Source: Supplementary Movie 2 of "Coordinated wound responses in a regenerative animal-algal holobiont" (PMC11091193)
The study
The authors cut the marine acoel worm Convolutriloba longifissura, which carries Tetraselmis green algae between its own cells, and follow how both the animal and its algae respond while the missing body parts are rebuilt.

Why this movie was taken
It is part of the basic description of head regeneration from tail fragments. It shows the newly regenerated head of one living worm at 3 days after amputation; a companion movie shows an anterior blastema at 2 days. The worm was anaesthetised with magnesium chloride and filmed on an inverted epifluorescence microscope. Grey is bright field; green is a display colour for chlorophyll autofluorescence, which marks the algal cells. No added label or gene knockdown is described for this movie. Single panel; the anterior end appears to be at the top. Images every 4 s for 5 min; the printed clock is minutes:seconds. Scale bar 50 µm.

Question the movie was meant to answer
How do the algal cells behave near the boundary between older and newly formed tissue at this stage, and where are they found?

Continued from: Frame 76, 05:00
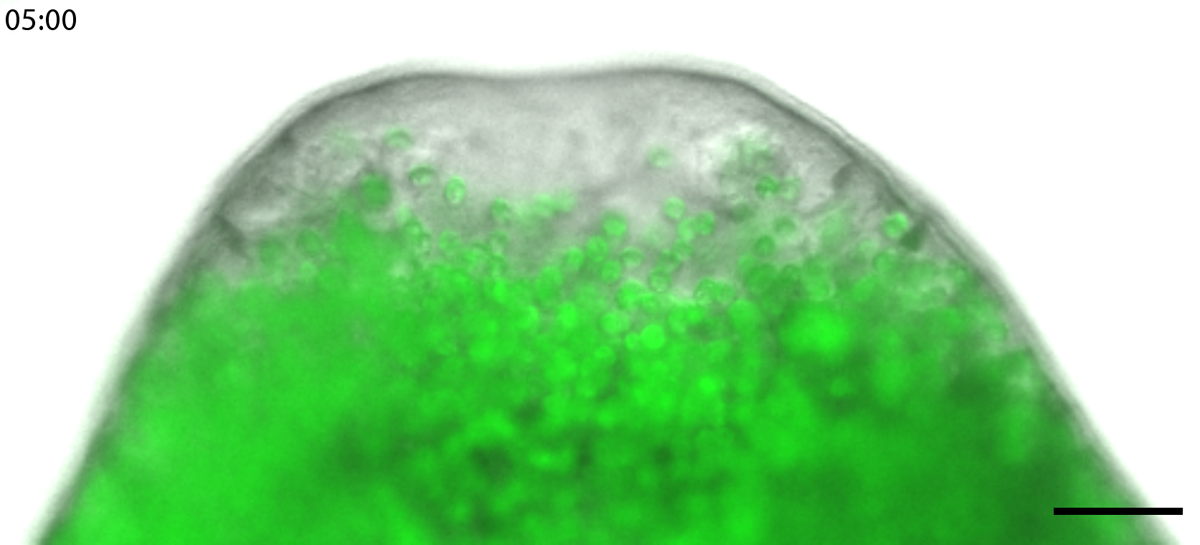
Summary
The worm rebuilt its head from its own cells and is still restocking it with *Tetraselmis*. In acoels generally, alga-free neoblasts make new tissue, so the algae must come from older tissue. At 3 days the epidermis is continuous; chlorophyll is dense behind, breaks into single algae at a ragged front and is nearly absent from the midline tip. From 00:00 to 00:20 the algae shift only a few micrometres, while the chlorophyll signal rises by about a sixth almost everywhere and then levels off, a change in fluorescence yield or illumination and not in algal number. From 00:36 to 01:56 one bright midline alga moves steadily forward by about 18–19 µm, over 0.2 µm/s, then nearly stops; two neighbours gain roughly 8–10 µm over a similar period. Most other algae gain and lose a few micrometres. Dark gaps in deeper tissue do the same, drifting back about 7 µm in the first minute and one drifting forward similarly in the last. The foremost limit changes little, but single algae appear in the midline notch by 03:04 and are still there at 05:00.

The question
The movie answers this partly. Where the algae are found is clear in every frame: crowded in older tissue, scattered singly at its edge, farther forward on both flanks and scarce at the midline tip. Their behaviour is partly clear: neighbours slip past each other, overlap, separate, pause and reverse (01:12, 03:44, 04:32, 05:00), a few travel one way for over a minute, and none swims freely. The part of the notch showing chlorophyll grows by about half from 00:20 to 05:00. Some algae moved there in the plane and others sharpened from blur, so early colonisation and rising into focus both contribute to the picture. One focal plane in one anaesthetised worm cannot tell crawling from host transport. Whether algae lie between or inside host cells also cannot be seen here; in *Symsagittifera* they are extracellular, lack a cell wall and flagella, and extend projections between muscle fibres (PMC4183113).

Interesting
1. Algae lead on both flanks, leaving a midline gap. The regenerating brain may exclude them, or midline tissue may be newer. The pattern is clear in this worm; the cause is a guess. Neural and neoblast-progeny labelling, with head sections from 2 to 7 days, would test it.

2. Small groups of algae move together, and others reverse, despite anaesthesia. Host tissue may be stirring or streaming them forward, or single algae may crawl. I am confident of the movement, but not of its source or benefit. Filming labelled host muscle, parenchyma and algae together in three dimensions, with and without myosin inhibition, would test the source; following algal spread over days after restoring or blocking contraction would test the benefit.

3. Pale, granular patches lie ahead of the front on both sides (00:00, 01:12, 05:00). They could be regenerating eyes, glands or pigment cells. The pairing is moderately clear; identity is very uncertain. Electron microscopy or eye and gland markers across regeneration would tell.

